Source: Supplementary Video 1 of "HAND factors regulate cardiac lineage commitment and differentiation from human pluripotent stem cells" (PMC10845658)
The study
The authors turn H9 human embryonic stem cells into heart muscle cells in a dish, by first activating and then inhibiting Wnt signalling (CHIR99021, then Wnt-C59, with vitamin C), and compare unedited cells with cells lacking the transcription factors HAND1, HAND2 or both.

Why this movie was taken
It is part of the basic description of the differentiation protocol. It shows the unedited line only, called wild type, at day 7 of differentiation. This line carries eGFP inserted at the start codon of NKX2.5 as a reporter, but the frames appear to be transmitted light (phase-contrast-like) without a visible fluorescence channel, so the brownish and grey tones do not report a marker. It is a single field of a dense cell layer, with black bars at left and right that are not part of the image. No clock, scale bar or labels are printed; frame interval, playback speed and magnification are not stated. About 108 of the 238 frames are distinct, so some are repeats.

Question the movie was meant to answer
What, if anything, do the wild-type cells do at day 7 of differentiation, and where in the field?

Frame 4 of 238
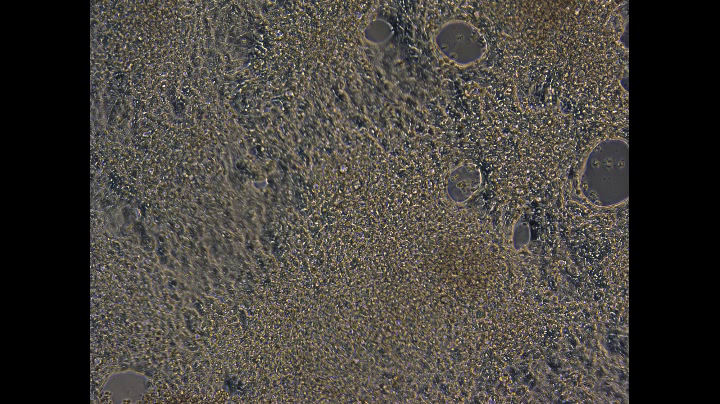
These human embryonic stem cells have become a crowded, nearly continuous tissue a week after being steered toward heart muscle, the stage at which this movie asks whether they have begun to work as muscle. In the protocol, CHIR99021 switches Wnt signalling on to push cells into mesoderm, then Wnt-C59 blocks Wnt secretion so that cardiac progenitors can form. In a comparable human protocol, contracting areas were already seen at day 7 (PMC6831300). In young cardiomyocytes, membrane currents and calcium cycling trigger each action potential, calcium drives actin-myosin shortening, and gap junctions pass the excitation to neighbours. This unedited line, with HAND1 and HAND2 intact, sets the baseline for the knockouts.

Here the cells are packed so tightly that most individual borders are lost, and denser, darker patches suggest crowded or piled-up cells. The sheet is interrupted by rounded, smooth-rimmed gaps, some holding a few small round cells or debris; such rims probably reflect tension in the cohesive layer around cell-free openings. Cells in the left half look smeared along one direction while those elsewhere are crisp, so that part of the sheet is probably moving during the exposure rather than being a different tissue. A single frame cannot show contraction, and transmitted light does not reveal NKX2.5, so cardiac identity is not yet shown; rhythmic displacement of the gap edges would be the telling sign.

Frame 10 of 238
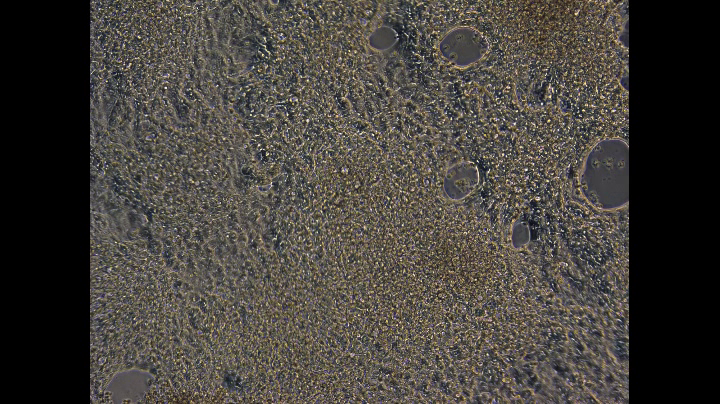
The tissue moves as a connected sheet, the first sign here that it generates force like early heart muscle. Cells along the left and upper side shift toward the middle of the layer. The two upper gaps ride with them and flatten, the slit-like gap on the left narrows, and the gaps on the opposite side move slightly the other way. The upper gaps slow after the first part of this travel, but the left half keeps coming in at a steady pace, so the sheet is not moving as one rigid piece. The tissue crowds first around the dense patch and middle gap and then toward the centre of the layer, while the tissue on the upper and left side is stretched behind it. Such coherent, unequal displacement with gap deformation argues against stage drift or crawling cells, and the debris inside the large gaps stays in place while their rims move. It fits the mechanical phase of a beat: probably calcium-triggered actin-myosin shortening in the middle of the layer, with adhesion junctions drawing neighbours along. Recoil after an earlier pull is still possible, and without a repeat the rhythm is unproven.

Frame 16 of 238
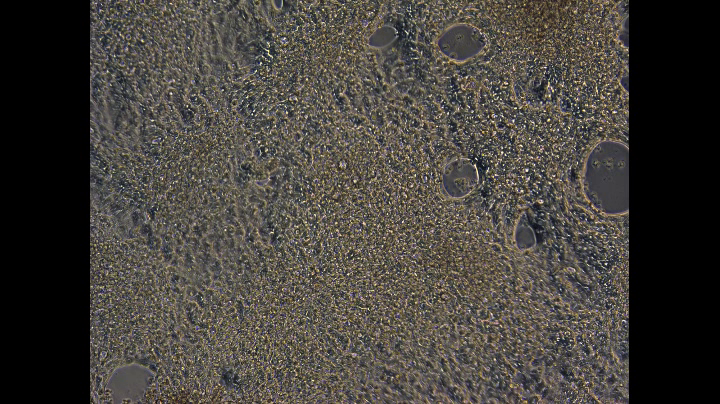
The sheet is now pulled in different directions at once, so force is still being generated or redistributed rather than simply fading. The small gap beside the dense central patch hardly moves at first, then shifts outward, away from that patch, at increasing speed, and stretches into a teardrop, as if its tip were held while the cells below drew its body away. The large gap at the right border moves the same general way by a smaller amount. Meanwhile the upper round gap shifts toward the upper border and becomes lens-shaped, so the tissue between them is stretched. The left half has not turned yet: it is still travelling inward.

Several gaps reverse their earlier inward travel, which fits elastic recoil as shortened cells relax. Yet the regions are at different points of the movement, so recoil of the whole sheet at once cannot explain it: cells beyond the small gap may be contracting out of phase, through delayed conduction across gap junctions or a separate pacemaker. Cells there regain detail by the end, while cells near the left border smear, because they are the ones still moving. One reversal makes beating more likely, but repetition is still needed.

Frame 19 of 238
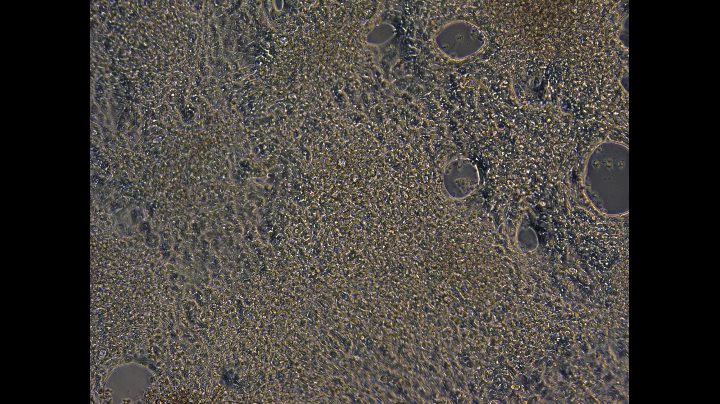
The sheet is spreading back out quickly around the middle, which fits cardiomyocytes relaxing after a contraction while a neighbouring region begins to pull. The small gap beside the dense patch makes its largest outward step so far, and the two upper gaps move further toward the upper border at a faster pace than before. The tissue between them therefore lengthens, and the middle gap becomes slightly taller. The left half, which was still coming in, is only now turning back, so it lags the rest.

Beyond the small gap, cells in the corner of the field have already begun to move inward while the gap itself is still moving out, so the tissue between them is being crowded. That supports a separately timed contraction on that side, pulling the small gap outward, rather than recoil alone. The small gap also loses much of its teardrop point and becomes a smoother oval, so the teardrop was probably a transient strain as parts of the rim were pulled at different rates.

In beating cardiomyocytes, relaxation follows calcium removal by SERCA and the sodium-calcium exchanger; calcium is not visible here, and a second cycle is still needed to establish rhythm.

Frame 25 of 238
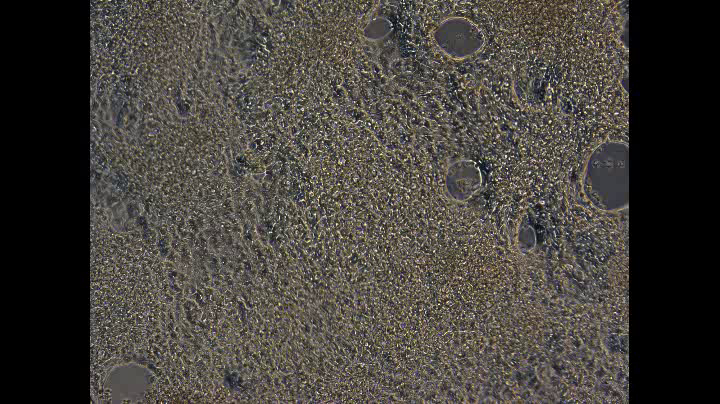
The sheet is no longer simply recoiling: its left half now moves out, away from the middle, while cells beyond the small gap come in. The left half makes one of the largest moves, and the two upper gaps go with it toward the upper border by a substantial distance; the slit shifts the same way. The middle gap moves the other way, toward the small gap, so the tissue between the slit and the middle gap lengthens.

The small gap reaches its farthest outward position and turns. Cells just beyond it, toward the corner of the field, move strongly inward to meet it, and the small gap is squeezed into a narrower, taller oval. The tissue between that corner and the gap is crowded while the centre of the layer is stretched, and on the far side the upper left tissue is crowded at the same time. Two shortened regions with a stretched one between them are hard to explain by a single pull and its rebound, and suggest that cells in different places are shortening at different times, perhaps as calcium-triggered contraction is passed along the layer. The inward turn near the small gap is a second reversal, so a beat is becoming likely, but a full repeat is not yet shown.

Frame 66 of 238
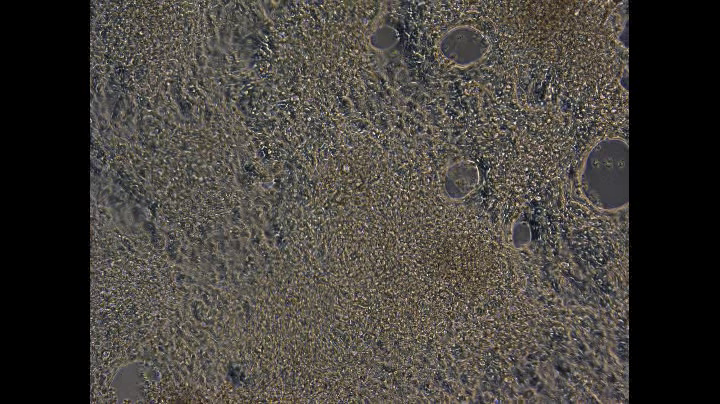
The layer is beating: since frame 25 it has gone through one and a half further cycles, drawing together near frame 39, spreading near frame 55 and drawing together again now, which supplies the rhythm that was missing. There is no resting pause; some part of the sheet is always moving. In each cycle the small gap moves inward and narrows first. The upper gaps then drop toward the middle and lose their lens shape, while the slit on the left moves inward and almost closes.

The tissue crowds in sequence: first beyond the small gap, then around the dense patch, then in the centre, then at the upper gaps, and last in the upper left, about one beat after it began. By then the next band has started on the opposite side. The local twitch near the small gap at frame 25 was therefore the leading part of the next beat. A band of shortening that crosses the sheet fits excitation spreading through gap junctions, with each region contracting in turn, though mechanical delay could add to the lag. In the mouse, calcium transients already propagate across the cardiac crescent at the onset of beating (PMC5059139).

The same gaps persist without tearing or closing for good, so the strain is reversible. Without a clock, no beat rate can be given.

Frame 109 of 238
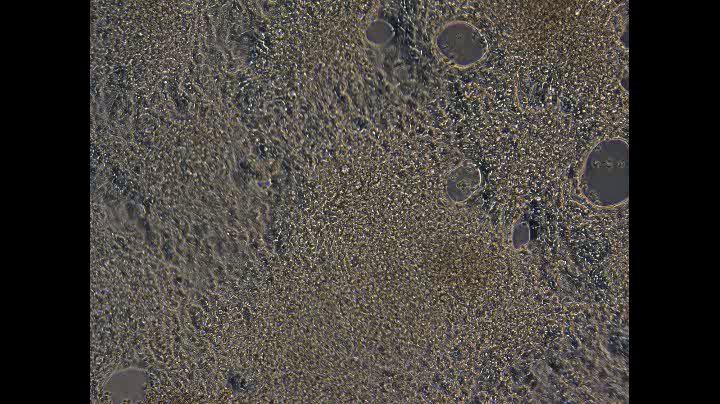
The tissue is still beating, and each of the nearly two beats in this interval runs through the same sequence, as expected if excitation repeatedly follows a similar path through coupled cardiomyocytes. Cells around the small gap and dense patch lead: the small gap moves inward and narrows, and the middle gap moves toward it, while the upper gaps are still outward. The upper and left tissue then draws in. Outward movement follows the same order, since the small gap moves out and begins to widen before the upper gaps and left-hand slit retreat. No region rests for long; as one side finishes, the other is already moving. Some movements now look abrupt, but the recording skips images here, so the jumps are not faster contraction.

A lag in both inward and outward movement favours a conducted wave. The left half is crowded about as strongly as the tissue near the small gap, although it lies farthest along the path, so it probably contracts itself rather than only being pulled; a purely passive layer would be expected to damp the strain with distance. The leading side is probably nearer the pacemaker, which may lie outside the field.

Between beats the gaps regain similar shapes and positions, so repeated contraction has not visibly remodelled or torn the layer.

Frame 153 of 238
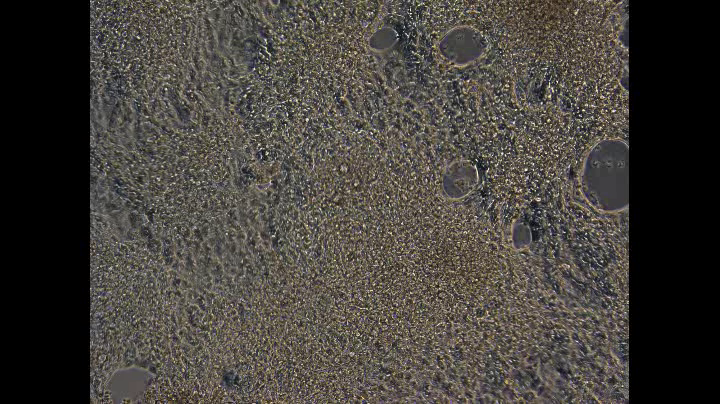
The beat keeps its rhythm and order, and the left side looks like an active contractor rather than only a passenger. In each cycle the dense patch beside the small gap darkens as that gap moves inward, and fades as it moves back out. While it is faded, a fainter dark patch appears in the left half, and the upper gaps shift toward the upper border. That left patch dissolves as the small gap leads the next beat. In both places the darkening comes close to the moment when the tissue is most crowded, so cells probably thicken and pack together as they shorten, and contraction passes from one region to the next across the layer, with left-side cells helping to pull the sheet outward. Darkness is not a general marker of shortening, because elsewhere crowded cells look brighter; local thickness and focus probably decide which.

The dense patch is therefore not simply piled-up cells, and the outward phase is not purely elastic recoil.

The upper gaps take about as long to move outward as to move inward, and their apparent jumps come from images missing in the recording. The layer remains untorn, and the same gaps return in each cycle.

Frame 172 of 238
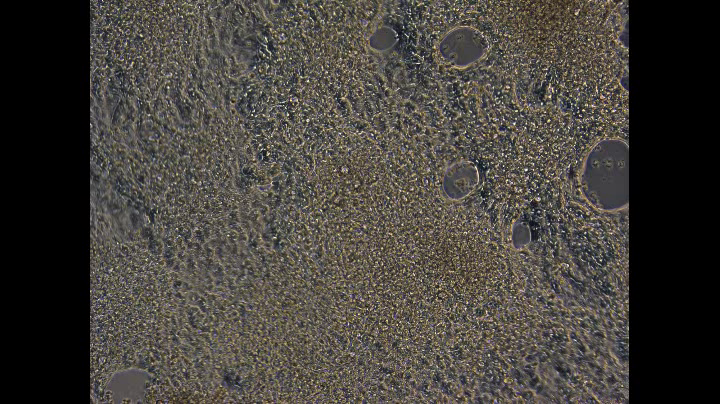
The beating tissue has completed one more cycle and returned to almost the same drawn-in state: the gaps regain their positions and outlines, and the dense patch beside the small gap is dark again. Such complete recovery suggests that cell-cell and substrate attachments carry the load elastically, and that the cardiomyocytes clear their calcium and re-excite reliably, without visible fatigue or tearing; the gaps travel as far in the later beats as in the early ones.

The same sequence recurs. As the dense patch fades, the left half is crowded and the upper gaps ride outward; the small gap then narrows and moves inward before the upper gaps follow. This supports shortening that passes along a repeated path from the small gap toward the upper left, with the dense patch and the left half marking an early and a late station, although focus change may still contribute to the darkening and calcium is not seen.

The upper gaps move outward about as quickly as they return. A comparably fast outward phase fits active pull from the left side, but elastic recoil may assist.

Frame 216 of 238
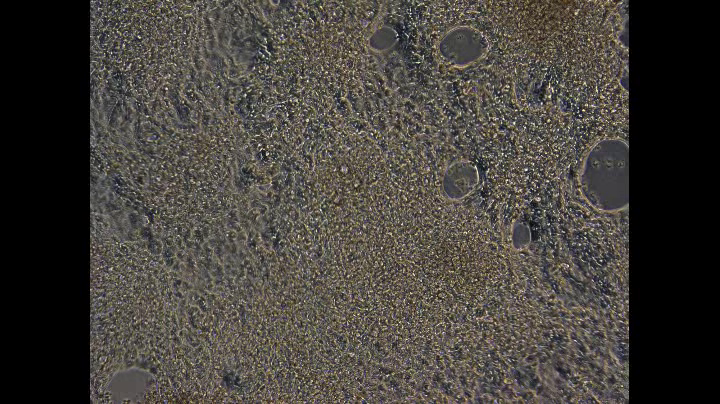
The tissue's working state has not visibly changed over these two beats: its cells still draw together, are pulled apart and recover without tearing or a drift in resting shape. Gap outlines and positions closely match frame 172. The order is also unchanged: the small gap shifts outward first and the upper gaps follow. The small gap then turns inward and narrows while the upper gaps are still outward, before they drop back.

The changes in darkness persist too. The dense patch is darkest just before the small gap reaches its innermost point, and palest when that gap is farthest out and the left half is crowded. It follows the local crowding closely, which fits cells there packing together as they shorten and being stretched again as the next region takes up the pull.

Movement reaches nearly the whole field, smallest near the right border between the upper and border gaps, so these wild-type cells form a mechanically and probably electrically coupled muscle layer by day 7, although some regions may be passively carried.

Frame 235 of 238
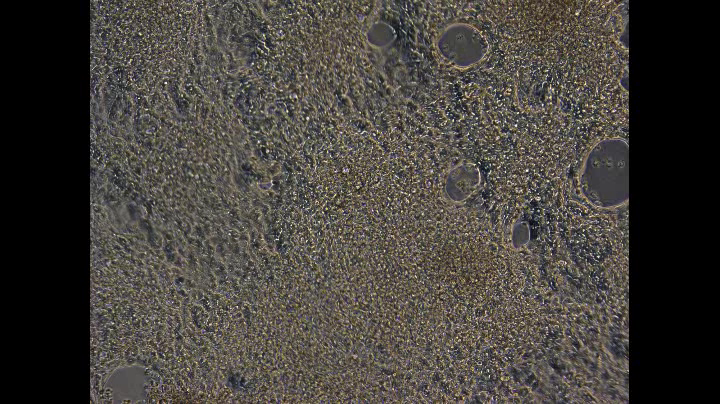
The cells run through most of one more beat in the usual order, so the tissue is still coordinated as the movie ends. The small gap moves outward while the upper gaps rise toward the upper border. It then turns inward and narrows while the upper gaps are still outward, and those drop back last. At the end the small gap is at its innermost, but the slit on the left remains slightly open and the left half is still coming in, so that side has not finished.

The small gap briefly takes its teardrop form again on the way out, as at frame 16, then smooths into an oval. This recurrence points to a reproducible strain from fixed anchorage or stiffness around its rim.

The dense patch's darkening shifts into the middle of the sheet before fading, then returns as the small gap narrows, while the left half darkens only weakly. Crowding therefore moves across a continuous coupled layer instead of switching between two sites, though focus may contribute to the weak left-hand signal. At day 7, these cells beat spontaneously across most of the field; pacemaker site and calcium remain unseen.

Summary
By day 7, the unedited cells form a crowded, connected layer that contracts rhythmically. In other cardiomyocyte cultures, calcium-triggered actin-myosin shortening drives such beats, adhesion junctions transmit force and gap junctions spread excitation; none of these is labelled here.

The movie holds about ten beats. Around the upper gap the tissue is drawn in near frame 10, spread near frame 27 and drawn in again near frame 39. Cycles seem to shorten from about 30 file frames to fewer, but this is a recording effect: the movie holds some 75 real steps, and after about frame 57 about twenty images are skipped. Once these are allowed for, the beat is steady, about 9.4 acquired images in every cycle, and its amplitude does not change.

The beat crosses the field as a band of shortening. It appears in the corner beyond the small gap, passes the small gap and dense patch, then the centre, the upper gaps and slit, and last the upper left. The passage takes slightly more than one beat, so the next band has entered before the last one leaves, and the sheet never rests as a whole. Local area changes by about 15% per beat, mostly along the direction of travel, with no loss of strength on the far side. Frames 172 and 235 show recovery of similar gap shapes without tearing.

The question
The wild-type cells beat spontaneously at day 7, and the movie clearly answers that part. Where they beat is answered largely. Movement crosses nearly all of the field: the tissue around the upper, middle and small gaps, the left half and the lower border all shift, and the area near the right border between the upper and border gaps moves least. A cohesive sheet can drag passive cells, but a band of crowding that keeps its strength across the field, with stretched tissue ahead of and behind it, is better explained by most regions contracting in turn. Beat rate, pacemaker site, calcium and NKX2.5 expression cannot be read, and without knockout cells nothing follows about HAND1 or HAND2.

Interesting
First, the contraction band is slow relative to the beat: about 0.8 of a field width separates one band from the next, and this can be seen within single images. In human embryonic stem cell cardiomyocytes, electrical conduction was about 35 mm/s at day 18 and rose to 120 mm/s at day 28 (PMC5339708); if this field spans a millimetre or two and the beat lasts about a second, conduction here would be far slower, perhaps because coupling is immature. Other explanations are a graded delay between locally paced cells, or re-entry around a circuit outside the field, which in human cardiomyocyte rings also runs slower than ordinary beats and leaves no long rest (PMC7070090). Motion also need not trace excitation exactly: in one study excitation spread in one direction while contraction began at several sites (PMC7511828). I am confident of the band and its order, much less of the cause. Calcium or voltage imaging of the whole well, with a gap-junction blocker, would decide.

Second, small round cells or debris inside the upper and border gaps stay in place while the gap rims move around them (frames 4, 19, 172). This rules out stage drift and suggests that the cohesive tissue shears over the dish, with only some anchored points. Substrate beads and focal-adhesion labelling would test it.

Third, the interval between beats is strikingly constant for cells only a week into differentiation, which fits one dominant pacemaker or one stable circuit driving the whole field. Longer timestamped recordings, with If or SERCA inhibition, would test the membrane and calcium clocks.

